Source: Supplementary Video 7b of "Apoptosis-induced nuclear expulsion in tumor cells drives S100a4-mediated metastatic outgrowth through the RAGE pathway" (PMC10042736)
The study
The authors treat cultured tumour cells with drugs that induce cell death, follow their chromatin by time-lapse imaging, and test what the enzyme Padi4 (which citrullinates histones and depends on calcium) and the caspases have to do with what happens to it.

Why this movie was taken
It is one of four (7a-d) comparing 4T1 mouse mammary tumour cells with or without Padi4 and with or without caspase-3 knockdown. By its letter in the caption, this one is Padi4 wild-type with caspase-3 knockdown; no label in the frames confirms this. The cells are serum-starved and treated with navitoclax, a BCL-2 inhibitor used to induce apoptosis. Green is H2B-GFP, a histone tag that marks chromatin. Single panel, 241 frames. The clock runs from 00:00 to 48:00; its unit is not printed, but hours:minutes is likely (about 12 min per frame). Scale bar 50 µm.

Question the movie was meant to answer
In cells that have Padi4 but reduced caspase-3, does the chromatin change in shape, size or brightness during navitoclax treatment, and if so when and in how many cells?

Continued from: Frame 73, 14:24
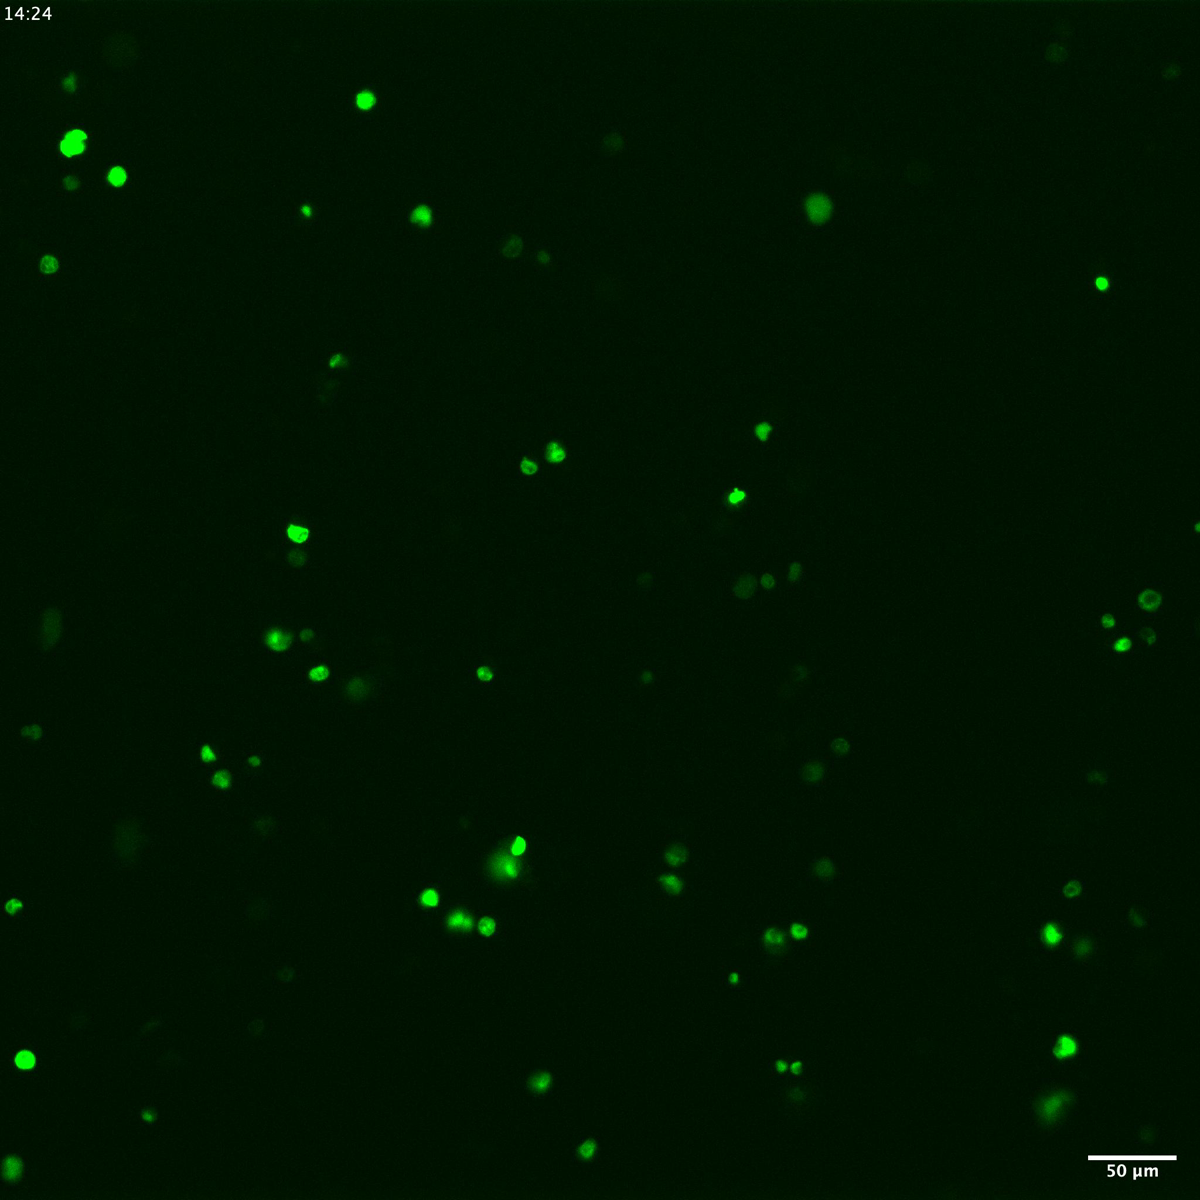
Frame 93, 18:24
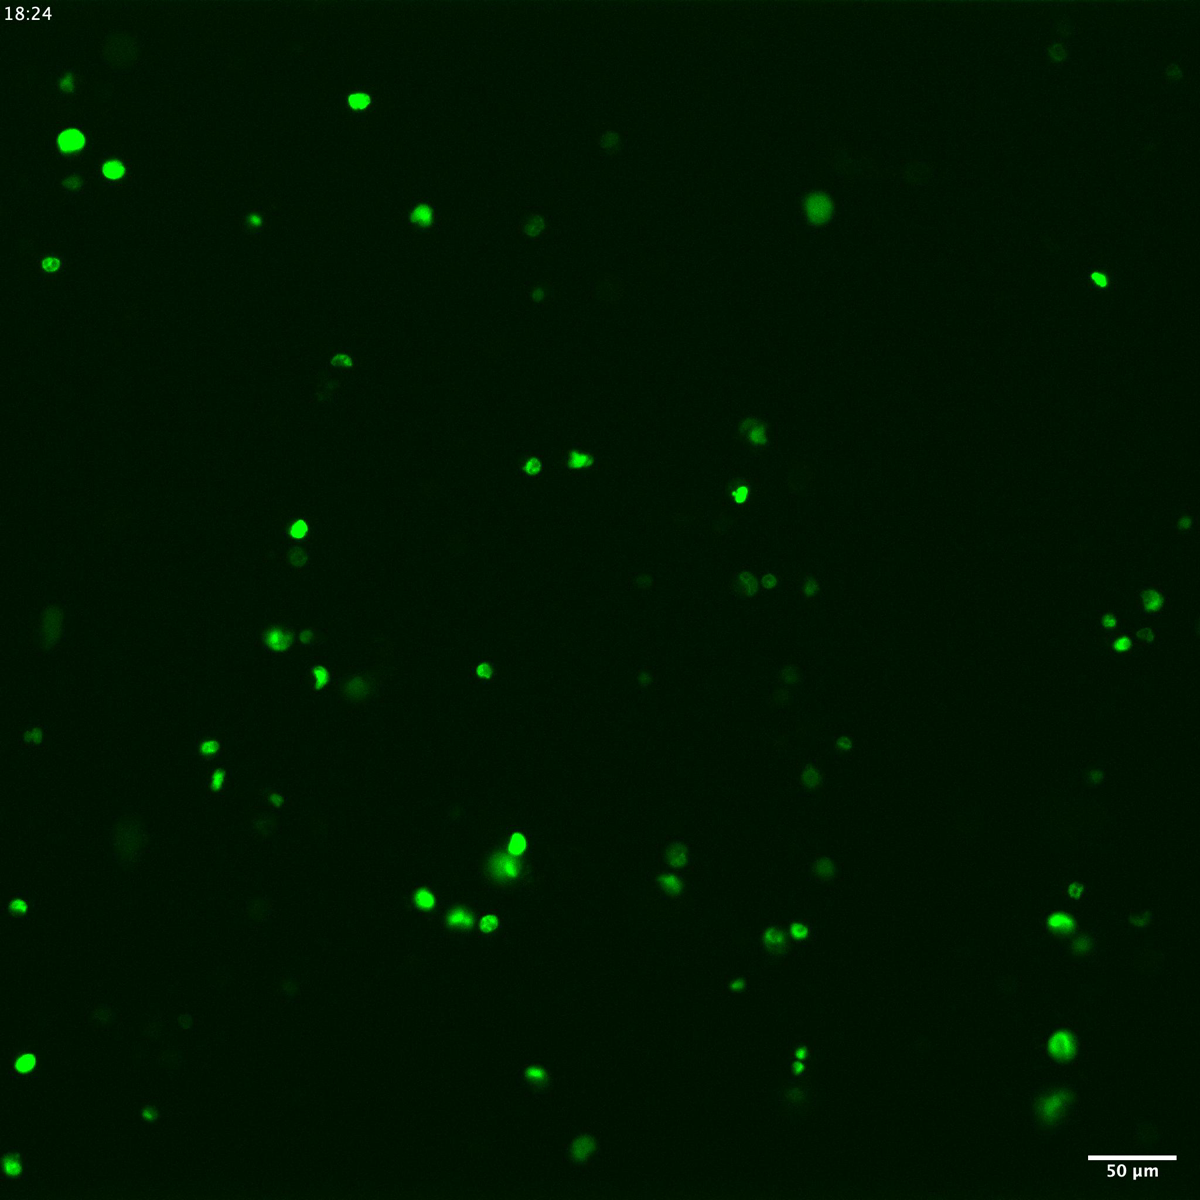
Two more nuclei loosen their chromatin, each within a few frames and each as its cell stops moving. Right of centre, the upper nucleus of a pair is compact and notched at 14:24, having travelled about 4 µm per frame. From 14:36 it dims, by 14:48 a faint halo lies beside a denser patch, and the cell is fixed. At 18:24 it is about 14-15 µm across versus 9 µm, while its partner stays crisp. At the bottom, below centre, another nucleus loses its internal texture between 15:36 and 16:12 and spreads from about 12 to 16 µm by 18:24. In both, the peak falls by roughly half while the total signal holds, so H2B-GFP is spread rather than lost. Partial decondensation fits, as Padi4 activity after calcium entry could produce. Passive swelling could do the same; lifting out of focus is less likely because movement stops at the same moment. A bright lower-right nucleus looks rounder and wider at 18:24, too recently to judge.

The two compact nuclei of the lower right-of-centre trio repeatedly come together and separate, as two touching cells would. The large upper-left nucleus rounds up, its cleft gone. Most other chromatin stays compact, and some cells still move 20-30 µm.

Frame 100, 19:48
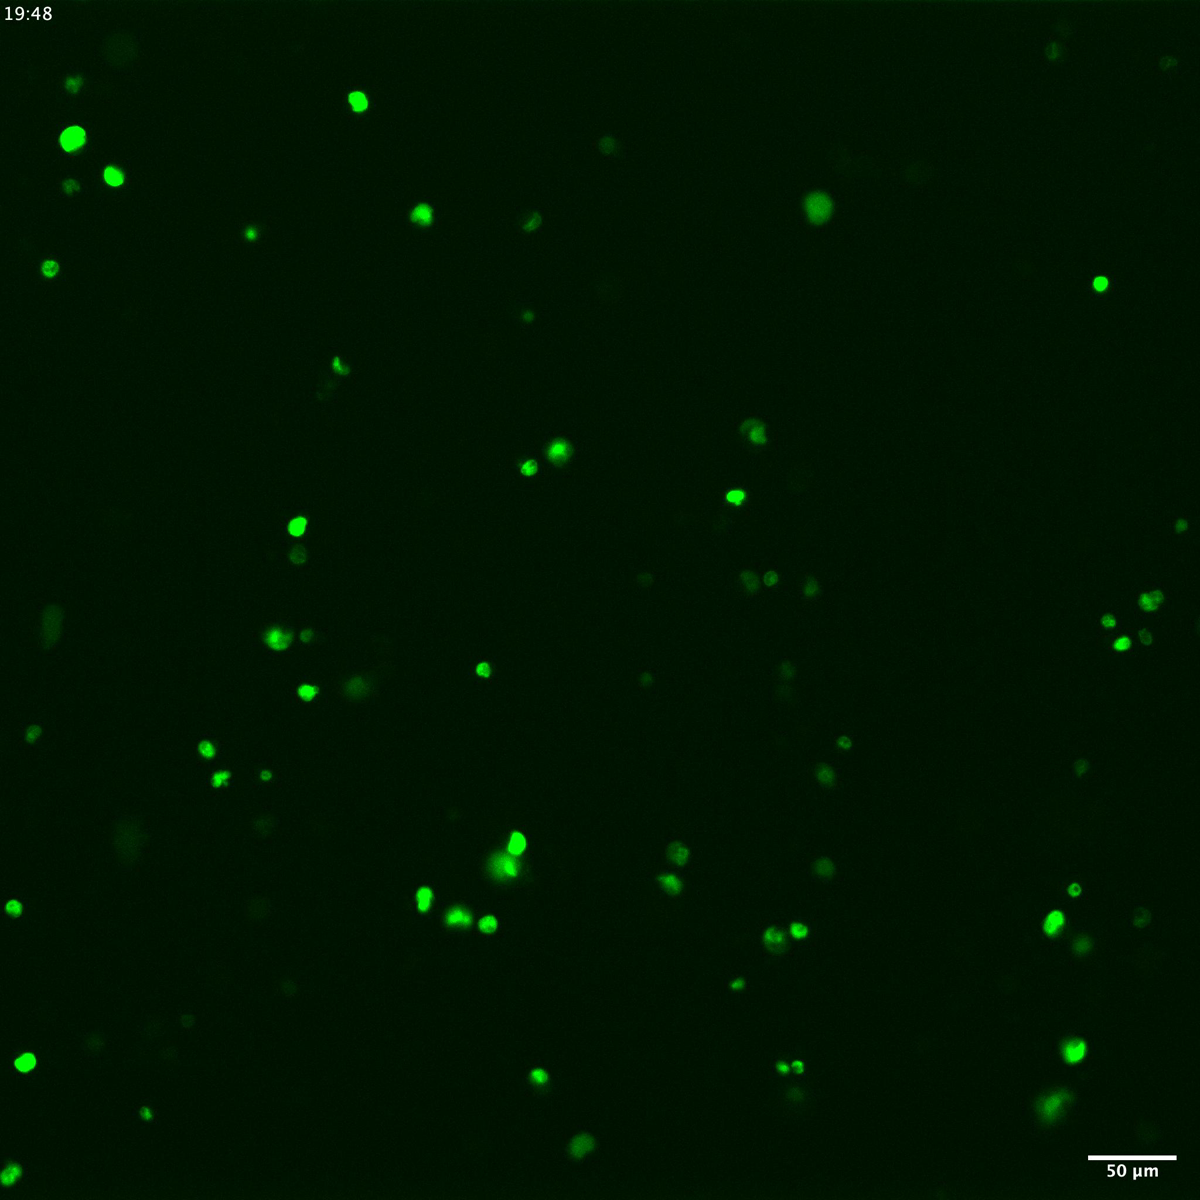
Another cell may be starting to loosen its chromatin, while most stay compact and keep reshaping. Just above centre, the right-hand nucleus of a pair goes from lobed and crisp to broad and dim at 19:00, then to a bright core within a soft halo that is still there at 19:48, roughly 15 µm across. Its neighbour stays sharp, so the change is local. Partial decondensation would fit, but the cell also moved about 12 µm and its outline keeps changing, so rising out of focus is at least as likely.

The widened lower-right nucleus narrowed and elongated, then became a smaller rounded body, so it was probably turning or deforming rather than swelling. The nucleus right of centre keeps its broad, dim outline and denser patch, which strengthens partial decondensation there; the left-edge oval and the hazy bottom nucleus also persist. The two compact nuclei of the lower right-of-centre trio close up and then lie side by side, still moving as separate cells, above their dim and motionless third neighbour. Loosening thus remains sporadic, and Padi4's part in it is unresolved.

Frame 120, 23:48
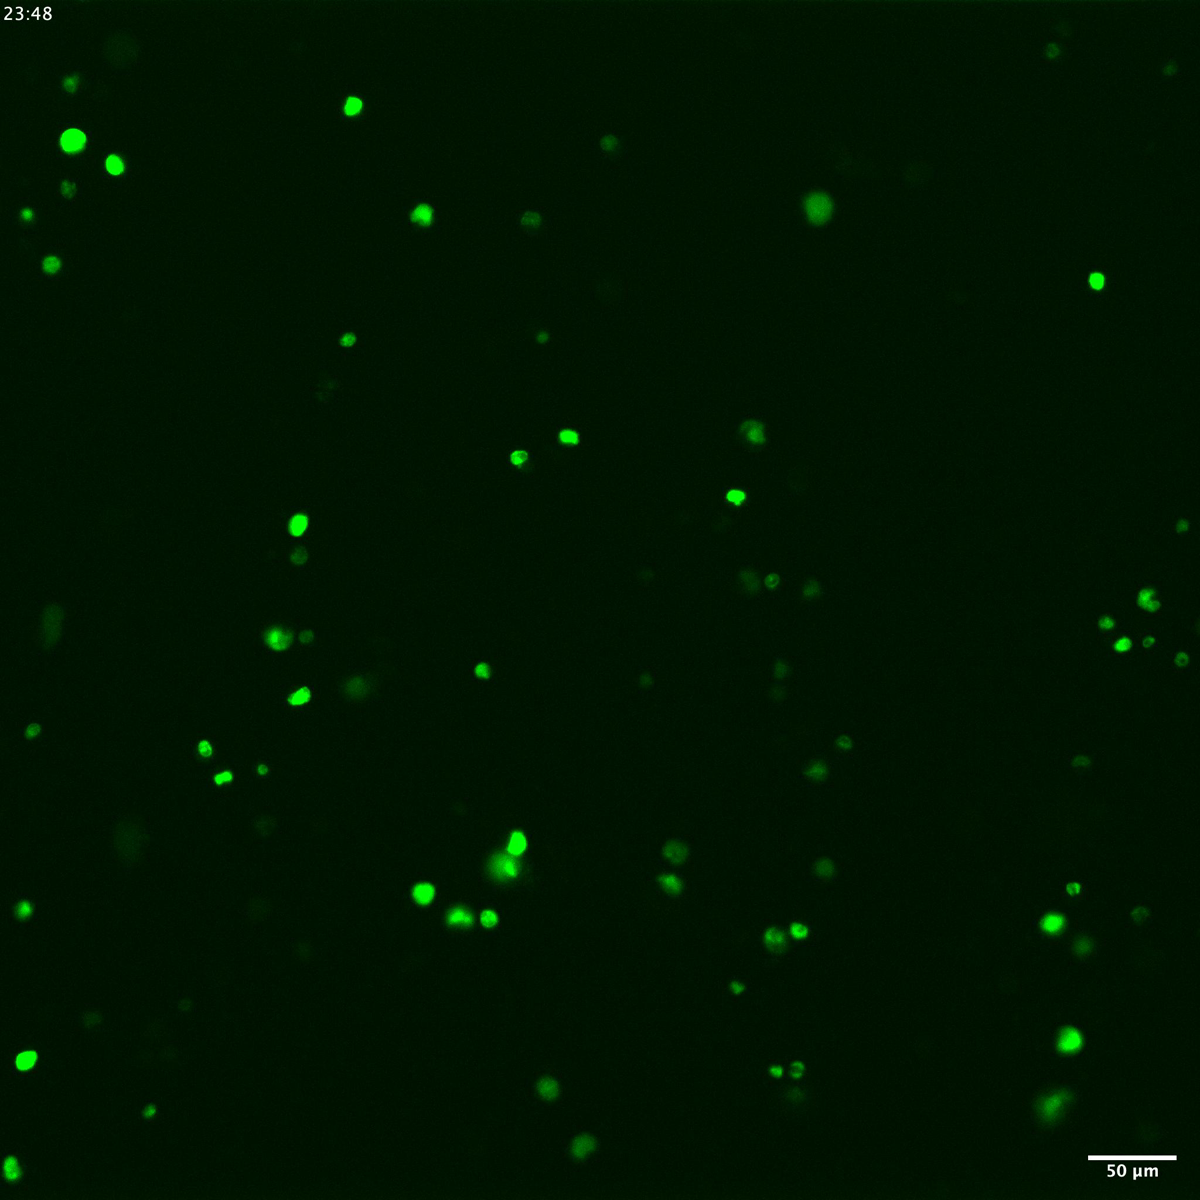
One more cell loosens its chromatin abruptly, and another probably does, while most of the others stay compact. Near the bottom, the nucleus just above the hazy one is bright and about 11 µm across until 20:12. At 20:24 its peak signal has dropped by more than 40%, and it then stays fixed as a softer, more even body of about 15 µm by 23:48. H2B spread through a larger volume would look like this, through Padi4 activity or passive swelling; its total falls by about a fifth, so some histone loss or defocus may add to it. In the upper left, near the edge, a small nucleus with a coarse internal pattern becomes smooth and slightly wider at 23:12 and stops moving.

The halo I described just above centre is not decondensation: that nucleus alternates between crisp and hazy as its cell moves around its neighbour, and is compact at 23:48.

In the lower central cluster, the elongated left nucleus rounds up and stays bright, as expected of reshaping rather than dilution. A small upper-left nucleus disappears after 23:36, and a similar one appears about 125 µm away near the left edge at 23:48. That is too far for crawling, so a loose cell may have detached and resettled. The left-edge oval and the patchy nucleus right of centre persist.

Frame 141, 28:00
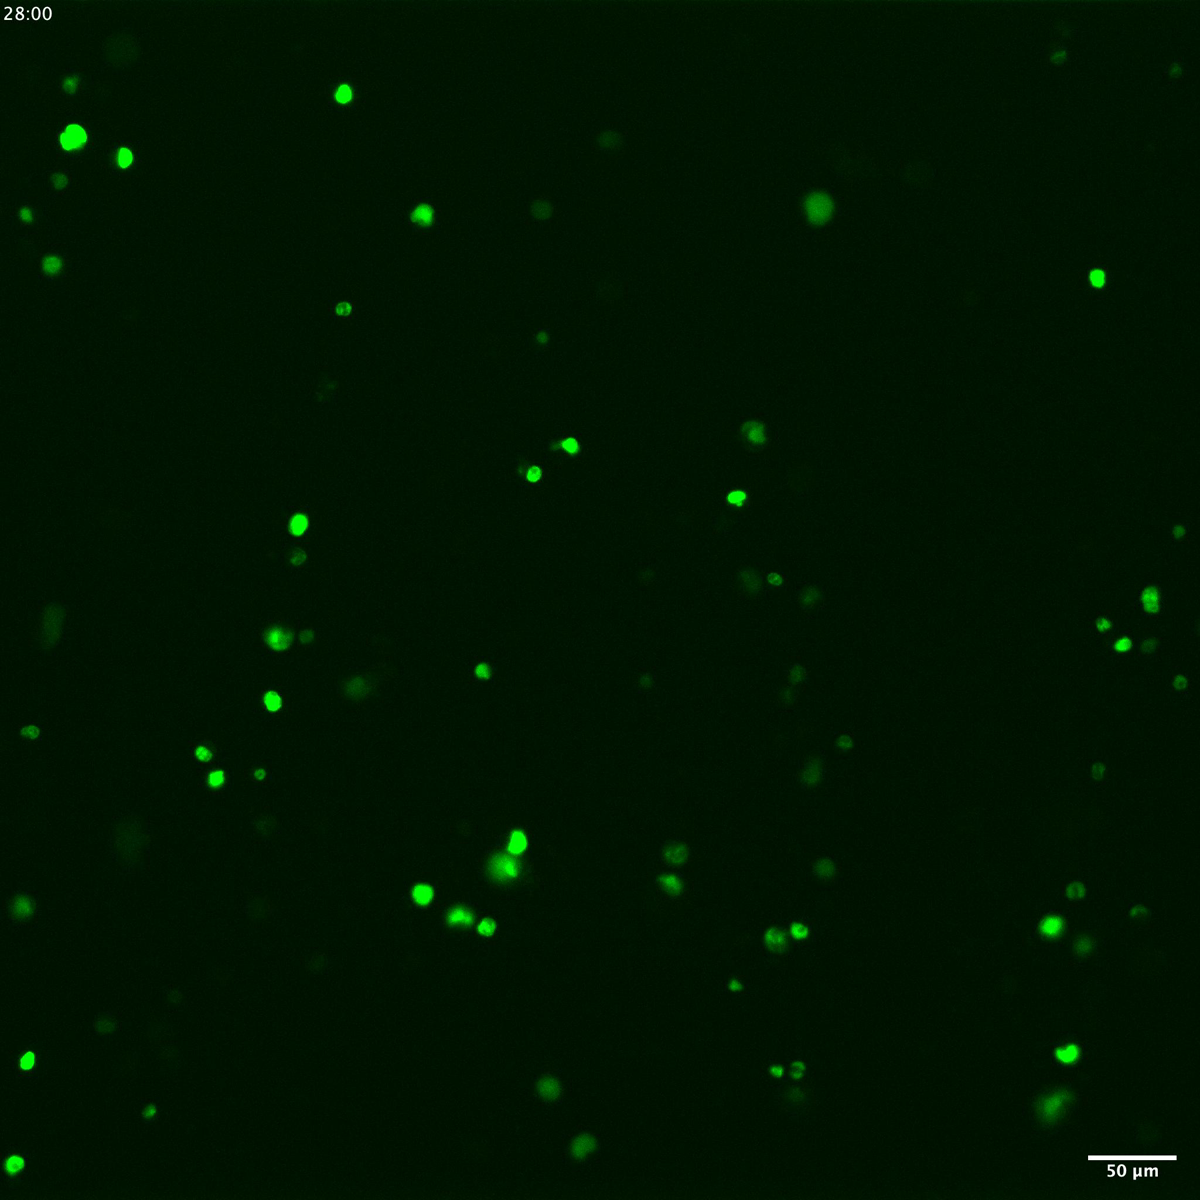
The population is dividing into active cells and inert ones, and several more nuclei soften as their cells stop. Only about a quarter of the trackable nuclei still move or change outline, and most of the lower central cluster keeps its place and shape. Inert cells have probably lost contractility and may be dead, many with their chromatin still compact, although H2B cannot show viability.

Near the lower left edge, a bright nucleus dims between 23:48 and 24:36 and then stays fixed, about 15 µm wide versus 10 µm, with its total signal roughly unchanged. In the lower right, above the bright nucleus of the cluster, a small nucleus with a clear notch or ring becomes wider and fainter at 24:36 and keeps its central line from then on. A dim nucleus right of centre also fades and broadens around 27:12. Chromatin loosening by Padi4 or by swelling would fit all three; nothing here separates them.

Others still reshape: left of centre, a bright nucleus shifts about 15 µm as it bends, and the widened lower-right nucleus becomes crisp and notched. Just above centre, the right-hand nucleus swells to a dim haze about 17 µm across at 27:12, then is compact by 28:00, so its cell probably lifted off focus. Haze alone is weak evidence; persistence with loss of movement is the better test.

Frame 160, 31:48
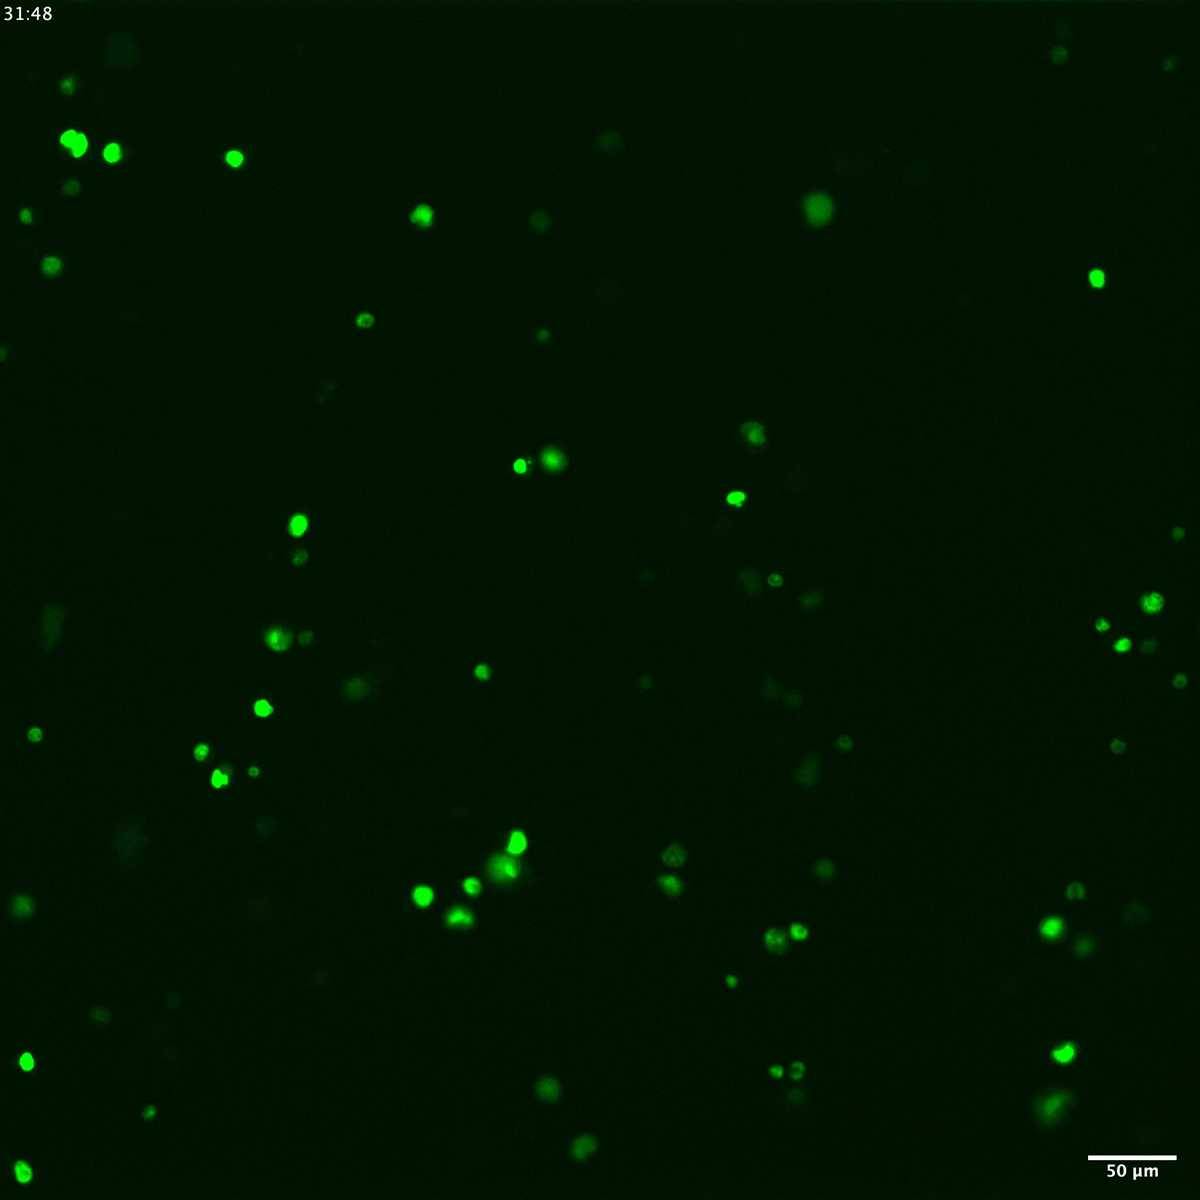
Chromatin stays compact in most of these cells, and some are still motile nearly 32 hours in, so decondensation remains sporadic. The bright nucleus in the upper left moves about 17 µm toward the top by 28:36, then reverses and travels some 85 µm toward the neighbouring cluster before almost stopping by 31:12. It stays small and dense throughout. Directed travel past stationary neighbours suggests a contractile, living cell. In the lower central cluster, a small nucleus moves about 24 µm around its neighbours, so inertness there is not complete. The large upper-left nucleus becomes clefted again, fitting reversible lobing or two overlapping nuclei.

Just above centre, the right-hand nucleus is hazy at 30:00, tighter at 30:36, then hazy again at about 15 µm; this reversal still favours focus or tilt over chromatin loosening. The lower-left candidate keeps its soft outline, which modestly strengthens decondensation, and the older candidates persist without clear further expansion. A dim lower-right crescent fades between about 29:48 and 31:00 to a fainter, rounder and wider haze that then stays in place, so its condensed chromatin has probably loosened, though part of the signal is also lost.

